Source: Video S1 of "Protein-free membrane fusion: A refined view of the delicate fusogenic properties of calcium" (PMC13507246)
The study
The authors hold cell-sized artificial lipid vesicles (giant unilamellar vesicles, GUVs) in microfluidic traps, replace the outside solution with one containing calcium, and test how calcium concentration, lipid composition and membrane tension affect lipid mixing and fusion. There are no cells or proteins in the membranes.

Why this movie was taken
It shows the simplest negatively charged membrane tested, 20:80 POPS:POPC, exposed to 10 mM CaCl2 in a solution of matched osmolarity. Two vesicle populations of the same composition carry different membrane dyes: Atto488 lipid (green) and Atto633 lipid (magenta). The single panel overlays both dyes on bright-field; the FRET channel is not shown. The rounded outlines are the posts of the trap, about 37 µm wide with gaps of about 6.5 µm. Confocal, 10x objective. The printed clock (hh:mm:ss) runs from 0 to about 41 min over 67 frames, about 38 s apart if evenly spaced. Scale bar 100 µm.

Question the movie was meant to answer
What, if anything, happens to the outlines, positions, number and colours of the trapped vesicles during exposure to calcium?

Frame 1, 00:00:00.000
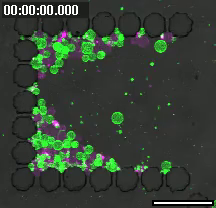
The system is a population of giant unilamellar vesicles: cell-sized lipid bilayers with no proteins, held by flow against posts whose gaps let fluid pass but retain larger vesicles. One in five lipids is POPS, whose negative headgroup makes neighbouring membranes repel each other; the neutral POPC makes up the rest. From other work, Ca2+ binds PS, screens its charge, can bridge facing bilayers and removes water between them. This can promote adhesion, and sometimes hemifusion or full fusion. With osmolarity matched, little osmotic tension should be added, so the test is whether calcium alone can drive these steps at modest PS content. Lipid mixing would spread Atto488 and Atto633 through the same membranes; full fusion would also merge two outlines into one larger vesicle.

At clock zero the vesicles are packed in two corner clusters, yet most Atto488-labelled ones keep separate, round outlines, roughly 10 to 20 µm across, as expected for intact membranes. Atto633-labelled vesicles fill spaces between them more faintly. One vesicle sits alone in the open chamber, so it lacks a large neighbour to fuse with. Some spots near the posts carry both dyes, but at 10x stacked small vesicles or aggregates could overlap, so this is not evidence of lipid mixing. The frame cannot show whether calcium has arrived.

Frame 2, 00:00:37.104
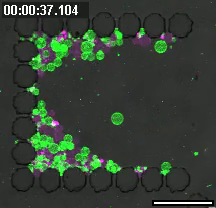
The vesicle packs are tightening against the posts, while the membranes still behave as separate bodies. In both corner clusters, Atto488 vesicles shift several micrometres outward toward the posts and crowd closer together, and along one wall some Atto488 membrane now reaches further into a gap. Outward flow through the gaps probably drives this, since most small drifting vesicles have also left the open chamber. Calcium-induced adhesion could add to the compaction by screening and bridging PS, but these frames cannot separate it from pressing by flow.

No fusion is evident: most outlines persist, and two neighbours now pressed together still show a notch between them rather than one larger round vesicle. Atto633 vesicles remain largely distinct from Atto488 ones, with no clear spread of dye. The lone vesicle keeps its size and nearly its place, so it shows no obvious osmotic swelling or shrinkage and is probably resting on, or stuck to, the chamber floor.

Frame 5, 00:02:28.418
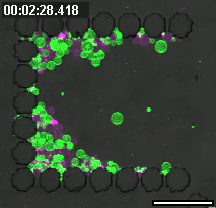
The trapped vesicles are being rearranged by flow, and their membranes still slide past one another without joining. In the lower cluster, Atto488 vesicles that were touching now sit slightly apart, including a pair whose outlines had overlapped. Those contacts had therefore not fused, and any calcium-driven adhesion there was weak enough to yield. A further Atto488 vesicle has docked on the upper cluster, probably carried in by flow, and it remains a separate sphere.

The clearest change is at one gap in the lower wall, where Atto488 membrane that was plugging the entrance now extends between the posts as a thin, beaded strand, which appeared by about 1:51 and persists. Suction through the gap could be drawing out a tube that pearls under tension, or small vesicles may be passing in single file; 10x cannot tell which.

Beside a bright Atto633 body, the overlap with Atto488 has disappeared, which favours stacking over lipid mixing there. The lone vesicle is unchanged.

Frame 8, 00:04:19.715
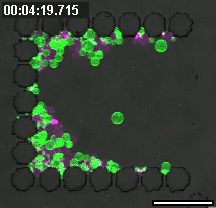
The membranes make one more rearrangement under flow, mostly by 3:05, and then almost stop, without clear fusion. In the upper corner, Atto488 vesicles slide along their neighbours into a short column. In the lower cluster, the vesicle that had drawn away from its neighbour is pushed about 5 µm back against it, so that contact opened and closed again within about two minutes. Each keeps its own round outline, so the packs are probably settling, with possible calcium-induced adhesion helping to hold contacts. Very bright Atto488 patches in both clusters look more continuous, but stacked vesicles cannot be distinguished from merged ones here.

The beaded strand at the lower gap has shortened to a tapered tongue by 3:05, so it did not last. Its outer beads may have pinched off or passed through, or a stretched membrane may have recoiled.

A bright Atto633 body reaches the upper wall by 3:42 and lodges beside a gap by 4:19, without visibly spreading its dye into the neighbouring Atto488 vesicle. The lone vesicle keeps its size, still giving no sign of a large osmotic volume change.

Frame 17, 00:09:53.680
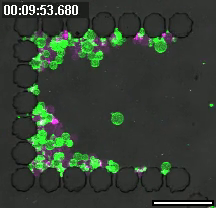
The trapped vesicles have settled into nearly static packs that still do not visibly fuse. Over five and a half minutes most Atto488 outlines keep their size and neighbours, including the short column in the upper corner. Small vesicles still drift through the chamber, so flow continues. Pressing by flow, perhaps with Ca2+-PS adhesion, probably holds the contacts.

Small membranes account for most changes. A dot of Atto488 membrane appears on the lone vesicle by 6:11 and stays, either a captured small vesicle or an outward bud; its host shows no obvious size change. Others gather beside the large vesicle at the upper wall by 8:02, without merging visibly into it. At the lower gap, membrane carrying both dyes reaches the far end of the gap at 6:11 and is gone by 6:48, leaving only the short tongue at the entrance, so membrane probably escapes there intermittently.

One patch in the lower cluster shows stronger dye overlap from 6:11 onward. Local lipid mixing is possible, but so is a stacked aggregate; the overlay cannot decide.

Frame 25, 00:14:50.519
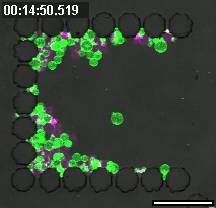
The vesicle packs are pressed closer to the posts in a single step between 12:22 and 12:59, after easing outward by only about 1-2 µm over the previous few minutes. Vesicles in both corner clusters move toward their nearest walls together, typically by about 2 µm and at most by about 4 µm, and then hold still again. Such a brief, synchronous response across separate packs fits a flow surge better than gradual Ca2+-PS adhesion. Neighbours still keep separate outlines.

Flow also pulls membrane into the gaps. At the last gap of the lower wall, a small bright Atto488 body beneath a round vesicle moves between the posts as a beaded tail by 10:30; the vesicle stays round. The tail then persists, unlike the earlier transient strand, so it is probably held by suction. At the upper wall, the bright Atto633 body beside the large vesicle is replaced by 12:22 with a compact dual-dye spot in the gap. Co-packing with an Atto488 vesicle is the simplest reading; local lipid mixing remains possible.

A dual-dye patch in the lower cluster becomes mostly Atto488 at the 12:59 step, which favours shifting, stacked vesicles there. The lone vesicle and its dot persist unchanged, so the surge did not dislodge it.

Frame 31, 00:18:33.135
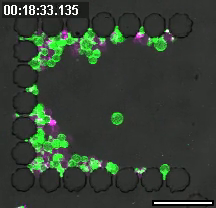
The vesicle packs hold nearly still for about three minutes, then compact again in one step between 17:56 and 18:33, most likely because flow through the gaps briefly strengthened. Loose vesicles in both corner clusters shift about 1-4 µm toward the posts, while membrane on three walls is drawn further into gaps at the same time. The beads between the corner posts become a continuous Atto488 strand, the Atto488 group at the upper wall tapers into its gap, and the tail at the last lower gap is longer and smoother. Such a synchronous, gap-directed response, like the one at 12:59, fits suction better than gradual calcium-driven adhesion, although adhesion could still help hold the pack together. A dual-dye fragment downstream may be membrane that escaped.

Most neighbours keep separate outlines and the dyes show no clear spread. The exception to watch is a very bright Atto488 pair at the inner face of the lower cluster, whose notch closes as the pack tightens. The pair stays elongated rather than rounding into one larger sphere, so pressing or overlap is likelier than fusion, but their shared dye cannot decide.

The lone vesicle stays put, supporting attachment to the floor; its dot is gone by 15:28, probably detached or out of view.

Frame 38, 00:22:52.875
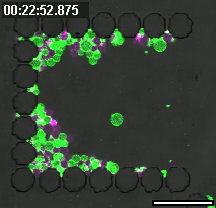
The vesicle at the last gap of the lower wall yields to the flow, while the rest of the population stays separate. Its round body and tail persist through 20:24, but by 21:01 only a small Atto488 plug remains between the posts. Suction probably pulled most of the vesicle through or ruptured it within those 37 seconds. A similar Atto488 body drifting downstream at 21:01 could be the escaped membrane, but others pass there too. No neighbour touched this vesicle, so its loss is not fusion.

The upper pack tightens by about another 1 µm by 19:10, when the corner strand already looks broken. From about 20:24 both packs relax slowly, by roughly half a micrometre per frame, so that loose members have moved about 1-3 µm back from the posts by 22:52 and the Atto488 group at the upper wall rounds up out of its gap. This partial reversal supports a flow surge, rather than irreversible adhesion, as the cause of the earlier compaction. Most neighbours keep their own outlines and dye. The bright Atto488 pair stays joined without a visible notch, yet it lengthens again as the pack loosens instead of rounding up, which fits two bodies sliding over each other better than one fused vesicle. The lone vesicle is essentially unchanged.

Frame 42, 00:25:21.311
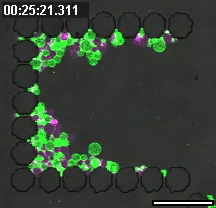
The lone vesicle finally lets go and is carried onto the lower cluster, which brings it close to large neighbours for the first time. It moves about 14 µm by 23:29, then about 50 µm more by 24:07, where it stops at the cluster's inner edge and stays put for the remaining 74 s. Flow toward the gaps probably carried it once its hold failed, so any attachment to the chamber floor was weak and reversible. It was released while the packs were easing outward, not during a compaction step, so a flow surge need not have freed it.

The vesicle remains round, about 22 µm across, with no flattened contact zone and no visible gain of Atto633. It has stopped about 5 µm short of the nearest bright Atto488 vesicle, with only dimmer Atto633 membrane between them. Fusion with that neighbour has therefore not really been tested yet, although a small contact with the dim membranes could escape detection at 10x.

Elsewhere, some loose members of both corner clusters ease about another 2 µm away from the posts, continuing the relaxation after the squeeze, and most outlines persist.

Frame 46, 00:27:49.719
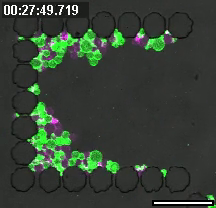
The newly arrived vesicle settles deeper into the lower cluster, but still behaves as a separate membrane. It moves about 9 µm further in by 25:58, which brings it onto the bright Atto488 vesicle below, pauses, then moves about 4 µm more by 27:12. Its first stop was therefore not a firmly fixed adhesion. Flow toward the nearby gap probably drives it. The brighter vesicle is now partly hidden, suggesting that it was displaced or overlapped.

Both carry Atto488, so colour mixing could not reveal fusion between them. However, the newcomer stays round, about 22 µm across, and clearly dimmer than its neighbour after about two minutes against it. Fusion should have evened out that difference and merged their outlines. It also gains no clear Atto633.

Other vesicles at the inner face of this cluster ease about 2-3 µm into the open chamber, gradually and largely as a group, which suggests continued loosening under flow with some contacts holding the members together. Most of the upper pack shifts only about 1 µm, but the large vesicle at the upper wall is drawn about 2-3 µm toward the wall at 27:12 and stays round.

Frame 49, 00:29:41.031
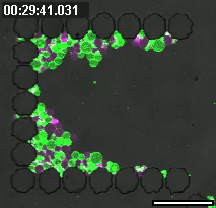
The vesicle population is now close to mechanical rest, with no visible fusion after nearly half an hour in the chamber. Measured against the posts, the upper packs hardly move, while a few members at the inner face of the lower cluster ease outward by only about 2 µm, so the earlier loosening is slowing. Small Atto488 particles still come and go in the open chamber, so free membrane is still being carried past.

The newcomer has stayed at the lower cluster for about five and a half minutes. It remains round, and dimmer than its Atto488 neighbour, extending the evidence against fusion between them.

At one upper gap, the bright Atto633 signal gradually narrows to the chamber-facing end, leaving dimmer Atto633 membrane in the gap. Adjoining Atto488 vesicles gain no obvious Atto633, so rearrangement of stacked membranes is more likely than lipid mixing. Prolonged contact at this PS content therefore still seems insufficient for visible merger, though limited hemifusion cannot be excluded without the FRET channel.

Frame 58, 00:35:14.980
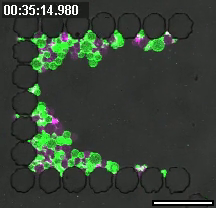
Two local changes alter Atto488 membranes in the lower cluster while the rest of the population barely moves. At 30:18 the bright Atto488 membrane beneath the newcomer bulges into the nearby gap, and the newcomer follows by about 2 µm. Suction at that gap probably drew both in; the bulge then stays and the newcomer remains round.

Near the back wall, another Atto488 vesicle still has a distinct rounded top at 30:55. By 31:32 that outline has given way to a lower, broader bright patch with a small peak, while a rounded, dimmer-centred vesicle beside it becomes easier to see; the arrangement then persists. Such a quick change suggests rupture and collapse, or a slide over stacked neighbours. Fusion of two Atto488 vesicles cannot be ruled out, because they share a dye, but it should leave a larger round vesicle, and none is clear here.

Elsewhere, most outlines hold. The newcomer stays dimmer than its neighbour after about 11 minutes at the cluster, and Atto633 vesicles show no obvious spread of dye. Contact in the chamber therefore still gives no widespread fusion, though the change near the back wall remains ambiguous.

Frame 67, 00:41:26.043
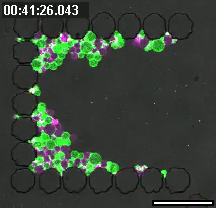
The vesicles end the movie as they have been for most of it: pressed together in calcium, but still separate membranes. From 35:15 to 40:12 hardly anything moves. The newcomer stays round, about 23 µm across and dimmer than its Atto488 neighbour after some 17 minutes at the cluster, and the column of small vesicles in the upper pack keeps its members.

Atto633 outlines and dual-dye spots stand out more by 41:26, in all the packs at once. The summed Atto633 signal rises by about a quarter while the Atto488 signal does not change, and vesicles carrying only Atto633 brighten too. Lipid mixing would dilute their dye, so a detection or focus change is the better explanation. Dual-dye areas had grown slowly in the crowded packs before this, but clearly resolved Atto488 vesicles gained little or no Atto633, which favours stacking over mixing.

Calcium probably screens PS and may bridge some contacts. In other work it left POPC bilayers unchanged but altered POPC:PS ones (PMC9775051), and stalk formation, which costs bending and dehydration, is the major barrier to lipid mixing (PMC7615193). With four in five lipids neutral PC, that barrier probably holds here. Limited hemifusion remains untested without the FRET channel.

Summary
These giant vesicles are protein-free bilayers, so only lipid chemistry and mechanical force act on them. From other work, Ca2+ screens and bridges PS, bringing membranes together, but merger also requires removing hydration water and bending leaflets into a stalk (PMC7615193). Here flow held the vesicles against the posts, and most remained separate. In the first four minutes they slid past one another; a contact open at 2:28 had closed again by 3:05. The packs then stood nearly still, interrupted by two abrupt, synchronous compactions toward the gaps, at 12:22-12:59 and 17:56-18:33, each up to about 4 µm and probably caused by flow surges. After the second they eased back slowly from about 20:24. One vesicle at the last lower gap was largely lost between 20:24 and 21:01, probably by extrusion or rupture. The lone vesicle released by 23:29, reached the lower cluster at 24:07, settled onto a bright neighbour by 25:58, and stayed round and distinct until 41:26. Hydration repulsion and bending cost in this PC-rich membrane probably kept neighbours from fusing.

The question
Most vesicles keep their outlines and dye while their positions change, chiefly with flow. Their number changes locally through docking, escape and probable rupture, but crowding prevents a full count. No clear fusion is visible: compare 0:00, 18:33 and 40:12 for persistent outlines, and 27:49 with 41:26 for the newcomer. By contrast, PE-rich vesicles in another movie of this study show widespread dye overlap and flattened, foam-like contacts within about five minutes, and later merge outlines. Here dual-dye areas grow slowly in crowded packs, but clearly resolved Atto488 vesicles gain little or no Atto633, so stacking is likelier. The sudden stronger overlap at 41:26 affects Atto633-only vesicles too and probably reflects detection or focus. The answer is clear for widespread fusion, which did not occur, but partial overall. Hemifusion, limited lipid mixing, the bright Atto488 pair that lost its notch by 18:33, and the collapse at 31:32 remain unresolved without FRET or higher resolution, and calcium arrival is not shown.

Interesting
1. The packs tighten fast and loosen slowly. Vesicles in separate packs move outward together within one frame (0:37, 12:59, 18:33), then ease back by about half a micrometre per frame (20:24 to 26:35). Flow surges explain the fast steps well; the slow return could reflect falling pressure, crowding or Ca2+-PS contacts that resist sliding. Confidence is high for the pattern, low for the cause of the return. Record pressure and tracer beads, and repeat without calcium or with EDTA.

2. Membrane in the gaps forms beaded strands, some transient (1:51 to 3:05), others lasting minutes (from 10:30). They could be tubes pearling under tension or small vesicles in single file. The strands are certain, the mechanism is not. Vary the pressure while imaging at high resolution, and photobleach one bead to test continuity.

3. The lone vesicle stayed put for about 23 minutes, including both later compaction steps, then released while still round and while the packs were easing outward. Weak, reversible attachment to the floor is likely, but a local flow change could have freed it. Confidence is moderate. Track tracer beads alongside isolated vesicles on passivated floors, with and without calcium.

